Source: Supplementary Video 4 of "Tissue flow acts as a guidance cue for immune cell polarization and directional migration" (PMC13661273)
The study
The authors culture explants of the anterior ventral blood island from Xenopus laevis embryos on fibronectin-coated dishes. Embryonic myeloid (EM) cells, the first immune cells of the embryo, leave the mesoderm at the explant centre and move within the ectoderm that lies on top. The authors ask what guides these cells.

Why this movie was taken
To compare myosin in EM cells with and without surrounding ectoderm. EM cells express GFP-tagged myosin light chain (GFP-MLC), shown in purple to yellow-white (probably an intensity scale; the colour key is not given) over a grey transmitted-light image. Left, "Intact": EM cells inside an intact explant ("native"). Right, "Fragmented": explant cut into small pieces, which releases EM cells into the open space outside ("free"). There are 60 frames; the clock runs from 00:00 to 04:55, most likely hours:minutes at 5 min per frame, though the unit is not stated on the movie. Scale bars 50 µm.

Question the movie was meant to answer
How is the myosin signal distributed in EM cells within intact ectoderm, and how in EM cells outside it?

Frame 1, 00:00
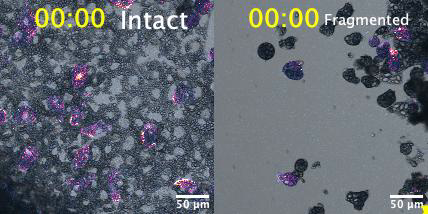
Embryonic myeloid (EM) cells are spread singly through the intact ectoderm, already carrying uneven myosin, while a few labelled cells sit outside the tissue in the fragmented culture. GFP-MLC marks the light chain of non-muscle myosin II, the motor that pulls on actin filaments. In other migrating cells, cortical myosin squeezes the cell body, retracts the rear and can drive blebs, and confinement often recruits more of it to the cortex. The comparison therefore asks whether surrounding ectoderm shapes this contractile machinery or whether EM cells build it on their own. GFP-MLC shows where myosin is, not how much force it makes, and brightness also depends on expression level.

In the intact explant, most labelled cells are irregular or elongated and show bright clusters, often along the margin: one has an intense focus, another a bright arc along one edge. Of the two labelled cells in open space, one is rounded and mostly dim, with slight enrichment at one edge; the other is more evenly labelled. Labelled cells touching the fragment vary from dim to very bright, so tissue contact may matter, though one frame cannot show it. The dark, granular unlabelled cells are probably yolk-filled embryonic cells, whose identity and migration cannot be judged yet.

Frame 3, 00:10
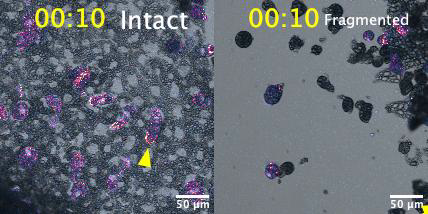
EM cells are repositioning their myosin as they change shape, and both cultures now suggest that it gathers at one end of the cell. In the intact explant, the cell marked by the arrow is compact at 00:05, then stretches to roughly 55 µm with its brightest GFP-MLC at the end opposite the new extension. That fits a contractile rear behind an advancing front, though two overlapping cells could look similar. Its neighbours also redistribute their clusters within minutes, so these are dynamic assemblies.

In open space, the upper free cell travels about 45 µm with a small knob always at its trailing side, but myosin is not clearly enriched there at 00:05 and gathers around it only by 00:10. Polarity therefore does not strictly require ectoderm, but here it looks intermittent. The lower free cell rounds up and shifts along with its unlabelled neighbour. Several unlabelled cells move too, some with narrow tails that change shape. They may be EM cells without the reporter, although passive drift could contribute, especially for the round ones.

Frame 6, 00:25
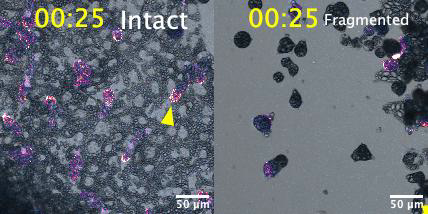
EM cells inside the ectoderm keep myosin at the rear while they move, which strengthens the earlier reading. The arrowed cell shortens at 00:15, stretches out at 00:20 with GFP-MLC concentrated in a rear crescent, then pulls that rear forward by 00:25. Its rear advances about 70 µm in 15 min, probably by repeated front extension and myosin-driven rear retraction, although a labelled neighbour overlaps its front and blurs its true length. Another elongated cell also advances with its bright end trailing.

The upper free cell still travels nearly 50 µm, but stays mostly dim. It puts out protrusions on different sides, and its trailing myosin spot is absent at 00:15 and 00:20, then returns faintly beside the trailing knob at 00:25. Free-cell polarity can therefore come and go during steady travel. The lower free cell shifts back and forth beside its unlabelled partner with little net progress. At the fragment edge, a compact, intense patch lights up between crowded cells; it cannot be assigned to one cell, so it does not show that contact recruits myosin.

Unlabelled cells change shape and move while a round cell nearby stays put, which argues against simple drift.

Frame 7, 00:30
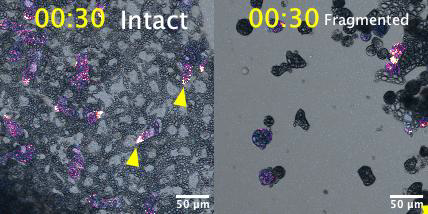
EM cells inside the ectoderm are now visibly retracting their myosin-rich rears. In the newly arrowed cell, the bright rear advances about 30 µm while the front gains roughly 20 µm, so the cell shortens, as expected if actomyosin contraction pulls the back in. The first arrowed cell also brings its bright rear forward. Elsewhere, two neighbours head toward each other, each with its brightest end trailing. GFP-MLC therefore seems to follow each cell's own direction rather than a fixed side of the tissue.

Both labelled cells in open space become rounder and more evenly labelled, without a lasting rear cap. They still shift position, and several unlabelled cells move the same way, so fluid flow could contribute. The round unlabelled cell that had stayed put now moves nearly 20 µm the opposite way, however, while the fragment holds its position, so one uniform flow does not explain all of this movement.

At the fragment edge, the intense patch becomes compact and round between touching cells, which may mean that it is a separate body rather than part of either cortex.

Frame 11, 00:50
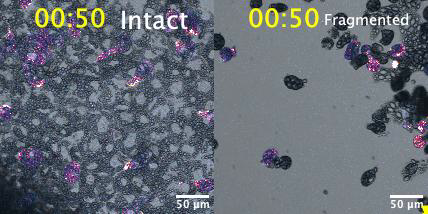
EM cells inside the ectoderm keep advancing with myosin at their backs, and an encounter appears to turn two of them round. The pair that approached each other at 00:30 touch at 00:35, and by 00:40 two cells leave in opposite directions with their brightest GFP-MLC on the sides that face each other. This fits repulsion in which each cell's former front becomes its contractile rear, as in contact inhibition of locomotion, which makes fly hemocytes repel after collisions [PMC4398973]. If they had instead passed each other, each would have moved about 60 µm in 5 min, faster than other migrants here, but 5-min sampling cannot exclude it.

One of these cells then draws its rear forward about 30 µm in each of the last two 5-min steps. Another cell stretches to roughly 60 µm with a thin, bright tail, which it then draws forward. A neighbour that barely travels keeps scattered clusters, so strong rear enrichment seems to go with persistent movement.

The upper free cell leaves the field rounded and evenly labelled. A third labelled free cell elongates, rounds and later carries a small trailing bright edge, so free cells can polarise briefly. The fragment-edge patch resolves into separate cells and a compact bright body, possibly a cell fragment. One of these cells loses its bright cap within 5 min.

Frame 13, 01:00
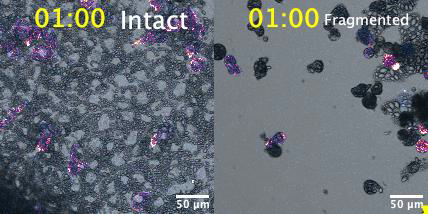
EM cells in the ectoderm now show what looks like the onset of polarity, not only its upkeep. A rounded cell with scattered myosin sends out a narrow protrusion by 00:55. By 01:00 its body has followed, with GFP-MLC brightest at the trailing end, so front extension may precede rear contraction here. Another persistent migrant keeps its bright rear through two steps of nearly 30 µm. A third stretches to about 60 µm, then shortens as its rear catches up, though neighbours crowd it. A nearby cell branches but barely travels, and its myosin stays patchy, again tying the rear cap to net movement.

Free cells also change shape: one elongates with roughly even myosin, and another narrows against its unlabelled partner with patches at both ends. They can evidently remodel their cortex without ectoderm, but neither settles on a single rear.

At the fragment edge, the compact bright body stays put while a labelled cell moves beside it, so it is probably not that cell's myosin cap.

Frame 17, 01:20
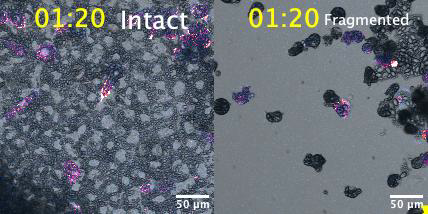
EM cells in the ectoderm can turn without losing their contractile rear. One migrant's bright end advances about 30 µm per 5-min step, roughly 120 µm in total, and GFP-MLC stays behind as its path bends, so the myosin cap probably realigns with a new front. By 01:20 this rear tapers to a point, as in a tail being pulled in. The branched cell retracts its arms, makes one short move by 01:10 with a trailing cap, then halts as its myosin disperses. This ties the cap to active movement more closely than before.

The labelled free cell beside its unlabelled partner travels nearly as far, about 110 µm, yet its myosin sits mostly on the outer, leading edge at 01:10 and 01:15, before becoming patchier. It may be pushed or towed by its partner. Unlabelled cells nearby head in different directions, arguing against uniform flow. The other free cell wanders, lobed and dim.

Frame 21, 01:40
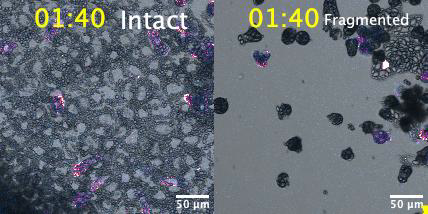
EM cells in the ectoderm keep renewing their contractile rear as they travel, and one begins to turn round. The migrant that turned earlier bends its path again and covers about 125 µm in 20 min, with GFP-MLC mostly at its trailing end. A second cell, elongated and fairly evenly labelled at 01:20, has a bright rear by 01:25 as it draws its back forward about 40 µm. It holds that rear until 01:35, then shortens and slows, and by 01:40 its myosin lies along the side that had led. The cap can therefore switch sides when a cell stops, not only fade. The once-branched cell barely travels; its myosin gathers at one end by 01:40, opposite a thin new extension.

Free cells still polarise briefly. The lobed one takes its fastest step, about 30 µm, by 01:40, with myosin newly gathered at its trailing edge. The paired cell instead carries it on a leading tip at 01:30 and 01:35, then loses it. That tip may be a contracting bleb, while the attached partner pushes or follows.

At the fragment edge, a labelled cell forms a crescent facing open medium, so contact is unlikely to be what recruits it. The crescent has gone by 01:40.

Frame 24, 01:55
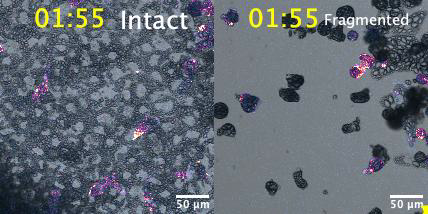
An EM cell that had barely moved in the ectoderm for more than an hour now polarises and runs. The once-branched cell, whose myosin had just gathered at one end, sends that bright end forward about 105 µm in 15 min, with GFP-MLC behind a dimmer front at every step. Gathering the cap thus came just before, or with, the start of the run. A second cell, which had slowed by 01:40, rounds up with scattered myosin at 01:45. It then forms a cap and moves about 20 µm back from its earlier heading by 01:50, so its former front has become its rear. By 01:55 it stretches and spreads its myosin into clusters. The cap thus seems to be rebuilt for each move, and not always at the same end.

Free cells also travel: the lobed one covers roughly 80 µm, mostly dim, with a small trailing patch at 01:55. A newly arrived cell develops a narrow, bright trailing tip. The paired cell again has its bright tip in front, so myosin position varies more without ectoderm.

Two very bright cells emerge at the fragment edge, with myosin around much of their cortex. The lower one is brighter on one side before they touch again, so contact need not cause that asymmetry; their sudden brightness may partly reflect emerging from beneath dense cells.

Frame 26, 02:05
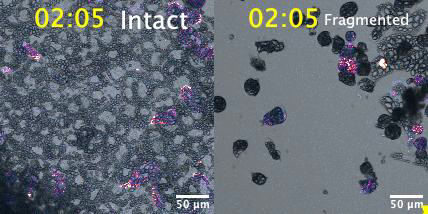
EM cells in the ectoderm keep assigning myosin to their own rear, whichever way they head. The cell that had just reversed travels about 60 µm in 10 min on its new heading; it draws in its long back by 02:00, then turns while its bright GFP-MLC end still trails. Two other cells approach each other from opposite directions, each with its brightest end behind. They nearly meet at 02:00, after which one shortens and the other broadens and turns; contact could have redirected them, but one encounter cannot show it. The lower cell, clustered at 01:55, advances its rear about 45 µm and regains a bright trailing point.

The lobed free cell has left the field. The newcomer covers about 45 µm, but its weak patch shifts from trailing to leading and back. The paired free cell loses its bright tip yet moves about 35 µm, so free cells can travel, actively or passively, without a stable cap.

At the fragment edge, bright myosin disperses into patches by 02:05 despite continued crowding, although overlap hides individual cell borders.

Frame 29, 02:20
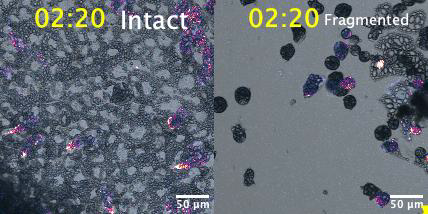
EM cells in the ectoderm keep dissolving and rebuilding the contractile rear as they alternate between pausing and moving. One migrant rounds up with myosin scattered around its margin at 02:15, and by 02:20 has gathered GFP-MLC into a rear crescent behind a dim new front. A lower cell, evenly patchy at 02:05, forms a trailing cap by 02:10 and draws it forward about 40 µm in the next 10 min. Another, emerging from the crowded group, ends with a narrow bright tail behind a broad dim body, as expected if myosin is concentrated where the rear retracts. A dark, unlabelled cell, probably an EM cell without the reporter, crosses the same ectoderm and covers about 90 µm in the interval.

The newcomer free cell now gives the clearest free-cell polarity so far. It travels about 75 µm with a clear, bleb-like protrusion in front, and myosin brightens sharply at its rear at 02:15, then weakens by 02:20. Ectoderm is therefore not required to build a rear cap, but may help sustain it.

Bright myosin in the clustered cells dims, reappears as separate patches and dims again as the cluster loosens; changing overlap or focus may contribute.

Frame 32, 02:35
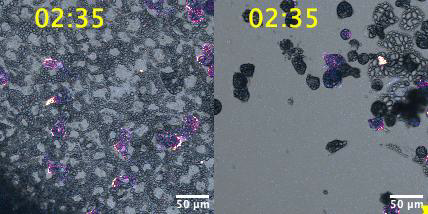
EM cells in the ectoderm keep coupling myosin to rear retraction, and losing the cap as they slow. One migrant's GFP-MLC-rich rear advances about 75 µm in 15 min, staying behind a dim front. Its neighbour carries a trailing cap until 02:30, then moves only about 15 µm while its myosin scatters. Two other cells crowd together, round up with clustered myosin, and by 02:35 one shifts away with its brightest edge toward the other. Contact may have reversed its polarity, but their overlap leaves identities uncertain.

The free cell that had just shown a rear cap loses it as it rounds up among its neighbours at 02:25; stacked, out-of-focus cells then prevent confident tracking. A labelled cell above becomes angular and patchy without one clear rear. At the fragment edge, however, a cell moves about 25 µm by 02:35 with myosin newly gathered at its trailing corner, again showing that cells at the edge of open space can polarise, at least briefly.

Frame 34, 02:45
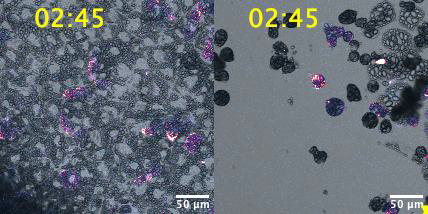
EM cells in open space can concentrate myosin around much of their surface without forming a rear. As the stacked group separates, a small, strongly labelled cell appears by 02:40, and by 02:45 it is alone and round, with bright GFP-MLC patches around most of its margin. That fits high cortical contractility without a front-rear axis, perhaps as it loses its neighbours, though it may already have been bright beneath them. It still shifts about 25 µm, so drift or active movement is possible. The larger, dim cell beside it also rounds up. The angular cell above, however, moves off with myosin at its trailing corner and then branches, so free cells again differ.

In the ectoderm, several cells keep trailing caps, one advancing its rear about 40 µm in 10 min. Another travels nearly as far with patchy myosin, so the cap is not strictly tied to movement, as I had implied. A lower migrant loses its cap as it slows and rounds up.

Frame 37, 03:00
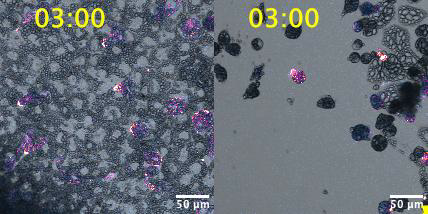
EM cells in the ectoderm again pair movement with a contractile rear. Two neighbours travel in roughly the same direction with GFP-MLC behind a dim front, one advancing its rear about 75 µm in 15 min and the other perhaps 100 µm, if crowding has not confused their identities. Both end short and compact, as expected after rear retraction. Two others round up, scatter their myosin and barely move after 02:55, so the cap again fades with pausing.

In open space, the small, bright free cell leaves its rounded state: it elongates by 02:55, then moves about 20 µm in its fastest step with myosin brightest at the leading side, perhaps in a contracting bleb. The large dim cell travels the opposite way, about 55 µm, carrying a bright trailing knob that disappears by 03:00 while it keeps moving. Their opposite paths argue against uniform flow, and free cells evidently travel with myosin in front, behind or without a cap.

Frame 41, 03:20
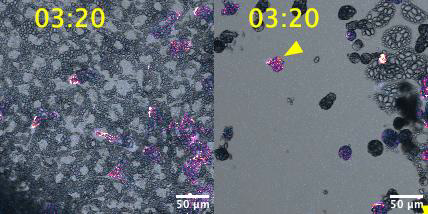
EM cells in open space keep moving myosin around the cell rather than settling on one rear. The arrowed free cell advances about 30 µm by 03:05 with a myosin-rich tip to one side of its front, then rounds up with a clear bulge at 03:10. By 03:15 it stretches to about 40 µm with a bright GFP-MLC tip on the side of that bulge; by 03:20 the extension is gone and a new bright bulge stands on a different side, with little net travel. This resembles blebs that swell, recruit myosin and retract at changing sites, though 5-min sampling cannot show that any one bulge does all three. A dimmer labelled cell leaves the fragment and covers about 110 µm behind clear leading protrusions, without a rear cap. A nearby unlabelled cell goes out and back, arguing against simple flow.

In the ectoderm, a migrant's myosin-rich rear advances about 125 µm in 20 min. Another advances, pauses with scattered myosin, then regains its trailing cap as it moves again by 03:20, so surrounding ectoderm probably favours renewal of the same polarity. Crowded neighbours stay patchy.

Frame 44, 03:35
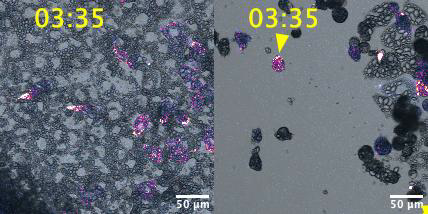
EM cells in the ectoderm renew the same front-rear order as they travel, while the strongly labelled free cell returns to a contractile, unpolarised state. The upper ectodermal migrant draws its rear forward about 80 µm in 15 min, turning while GFP-MLC stays at or near its back. A second trails its cap for roughly 55 µm, and a newcomer tapers to a bright tail by 03:35. A fourth, if crowding has not confused its identity, loses its bright rear and rounds up with marginal patches.

The arrowed free cell makes a narrow, myosin-rich tip at 03:25 where its bulge stood at 03:20, roughly a quarter turn or more from its 03:15 tip. At 03:30 the bright patch sits on one side while a clear bulge opens on the other, and by 03:35 the cell is round again with patches around its margin and little net travel. Repeated bulging and retraction at shifting sites would fit, so its high cortical myosin does not convert into displacement here. Beside the fragment, a dimmer labelled cell travels about 60 µm without a stable cap. Unlabelled free cells change shape and head in opposite directions, so uniform flow cannot explain their movement.

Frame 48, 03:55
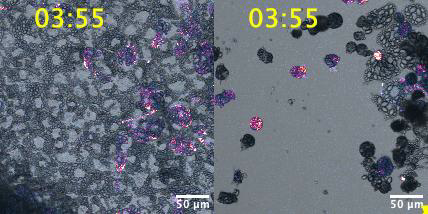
EM cells in the ectoderm again hold myosin at the rear through long runs. The upper migrant draws its bright rear forward about 115 µm in 20 min while turning. A second advances its rear about 85 µm but repeatedly leaves it behind: a thin, myosin-rich tail at 03:40 is gathered in by 03:45, and another, roughly 50 µm long, extends at 03:50. By 03:55 this tail is dimmer and no shorter, though its tip has slid forward about 15 µm, as if the front keeps outrunning a held-back rear that is only slowly coming free. A third has weaker myosin at 03:50, then strengthens its cap on the same side as it stretches again.

Free cells more often carry myosin in front. The arrowed one, previously stalled, puts out protrusions and travels about 35 µm after 03:40, with its bright patch mostly leading. Another leaves the fragment with a bright leading tip, then rounds up and stalls.

A very bright, round, unpolarised cell appears in open space at 03:45 and has apparently shifted about 135 µm by 03:50. That is probably passive transport, unless I have confused two cells.

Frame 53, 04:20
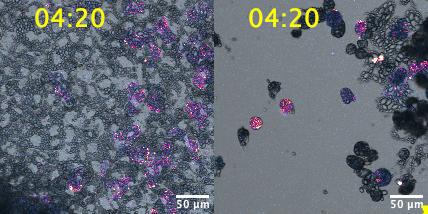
EM cells in the ectoderm still turn a myosin-rich rear into forward movement, though few hold a strong cap by 04:20. The clearest cycle occurs in one lower migrant: it is long and almost evenly labelled at 04:00, pulls its back forward about 40 µm by 04:05 with GFP-MLC intense at that end, then becomes an oval with marginal patches by 04:10. A newcomer travels about 75 µm with a trailing cap, which breaks into clusters as it stretches at 04:20. Crowded neighbours remain patchy.

In open space, one cell rounds up at 04:00, stretches to about 40 µm behind a clear, myosin-poor protrusion, then shortens, netting about 55 µm. A dimmer cell travels roughly 70 µm without a stable cap. The bright round cell stays exactly in place with patchy cortical myosin while labelled and unlabelled cells move around it, so they are probably crawling, and high myosin without polarity again gives no displacement.

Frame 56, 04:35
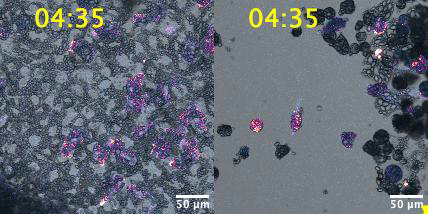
EM cells in the ectoderm again rebuild strong contractile rears after the weaker caps at 04:20. An upper migrant, only patchy then, has GFP-MLC gathered at its back by 04:25; its rear then advances about 45 µm in 10 min, and the cap stays behind the dimmer body as the path bends. A lower cell stretches, loses much of its rear enrichment by 04:30, then shortens with myosin trailing again, advancing its rear about 45 µm in all. Actomyosin thus seems to be reassembled at the same end for each retraction, even as crowded neighbours stay patchy.

In open space, one free cell barely moves at first, then shifts about 25 µm and narrows to nearly 60 µm with a clear, myosin-poor protrusion. A dimmer cell travels roughly 65 µm with a faint myosin knob in front at 04:25, but no lasting cap. The bright round cell stays fixed while two unlabelled cells pass in opposite directions, supporting active crawling rather than uniform flow.

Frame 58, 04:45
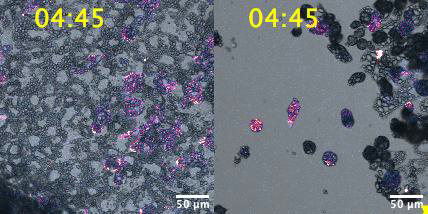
EM cells in the ectoderm keep pairing travel with a contractile rear, while those that stop stay rounded and unpolarised. A lower migrant, followed through neighbours that may confuse its identity, advances about 60 µm; its GFP-MLC is patchy at 04:40, then again caps the trailing end. What looked like one long body at 04:35 resolves into two round cells that barely move, with myosin scattered around their margins. The upper migrant probably slows after 04:40 as its cap fades.

In open space, myosin switches ends. The narrow free cell advances about 15 µm and rounds up with its brightest patch in front; by 04:45 it stretches with a bright tip at the opposite end and slips slightly back. A dimmer cell leaves the fragment, covering about 65 µm with a leading myosin-rich knob that has gone by 04:45. Another turns and rounds up with a bright side that does not match its path, while an unlabelled cell heads the opposite way, so active crawling remains likelier than flow.

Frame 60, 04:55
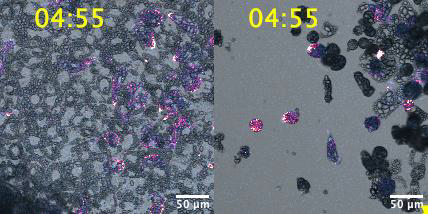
EM cells end the movie as they have behaved throughout: those in ectoderm mostly keep myosin at the back, while free cells keep moving it around. In the ectoderm, one migrant is short and evenly patchy at 04:50, then stretches to roughly 50 µm with GFP-MLC at one end, probably the rear. Above it, a bright tail shifts about 35 µm behind a dim body, if crowding has not confused its identity, while lower neighbours stay round and patchy.

In open space, the narrow cell rounds up with a bright side opposite a small, dim bulge. A dimmer cell heads back toward the fragment, about 40 µm, with a leading myosin knob that fades by 04:55. Another makes a clear bleb, then elongates without a cap. A labelled cell touching unlabelled ones concentrates myosin on its free side, so contact does not explain that cap.

Together, the movie suggests that ectoderm stabilises rear myosin rather than creating polarity, though it does not test force or guidance.

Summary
EM cells crawl by repeatedly stretching and shortening, and myosin II, reported by GFP-MLC, probably contracts the part being drawn in. In intact ectoderm, travelling cells usually hold myosin in a rear crescent or tapered tail behind a dim front. This is visible by 00:25, persists through turns at 01:20, and remains strong at 02:20 and 03:35. Each cell's cap follows its own heading. The cap usually scatters when a cell pauses and rounds up, then re-forms as it moves again (02:15–02:20), although one cell travelled with patchy myosin around 02:45. A cell that had barely moved for over an hour gathered a cap at 01:40 and ran about 105 µm by 01:55. Overall the labelled population crosses the field: the half nearest the dark, thick corner holds about 70% of the GFP-MLC signal at first and roughly 10–25% by the end, as expected if cells disperse from the explant centre.

In open space, EM cells also move and change shape, but their myosin shifts between rear, front and scattered patches. One free cell built a rear cap at 02:15 that weakened within 5 min; another formed myosin-rich tips at changing sites and rounded up with little net travel (03:05–03:35). Crossing paths favour active crawling, though drift probably moved some cells. Ectoderm therefore appears to stabilise rear myosin, not to create it.

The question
In intact ectoderm, moving EM cells mostly concentrate myosin at the trailing end, whereas slow or crowded cells carry scattered patches; 01:00, 02:20 and 03:35 show this best. Outside ectoderm, myosin is dim and fairly even, patchy around a rounded cortex, or briefly gathered at either end. Frames at 01:00, 03:35 and 04:55 show this variety, and 02:15 shows a transient rear cap. The movie answers the question partly: the difference in persistence is convincing by eye, but few free cells are labelled, crowding confuses identities, and brightness varies between cells. It cannot separate loss of ectodermal contact or confinement from other effects of fragmentation, and it does not measure contractile force.

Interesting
First, ectodermal cells sometimes rebuild the cap at the same end after pausing (03:20), but can also switch it: one cell stopped and left the other way with its former front as its rear (01:40–01:50), and two cells seem to have repelled each other after touching (00:30–00:40). Contact inhibition of locomotion, known in fly hemocytes [PMC4398973] and frog neural crest [PMC3877381], could explain the second case but not the lone reversal. I am confident of the lone reversal, less of the repulsion, since the pair might have passed each other. Tracking mixed, differently labelled EM cells every few seconds through collisions, with a front marker, would settle this.

Second, free cells sometimes carry myosin in front (01:30, 03:00, 04:40). This could be a contracting bleb or a reversal of polarity; I favour blebs, with low confidence. Imaging membrane, actin and myosin together every few seconds would distinguish them.

Third, a bright, round free cell stays fixed with cortical myosin patches (04:20–04:35), so abundant myosin without polarity may be unproductive. Its immobility is clear, but it could be unhealthy or poorly attached. A viability dye, an adhesion assay and locally photoactivated RhoA, to impose a rear in such cells, would test this.

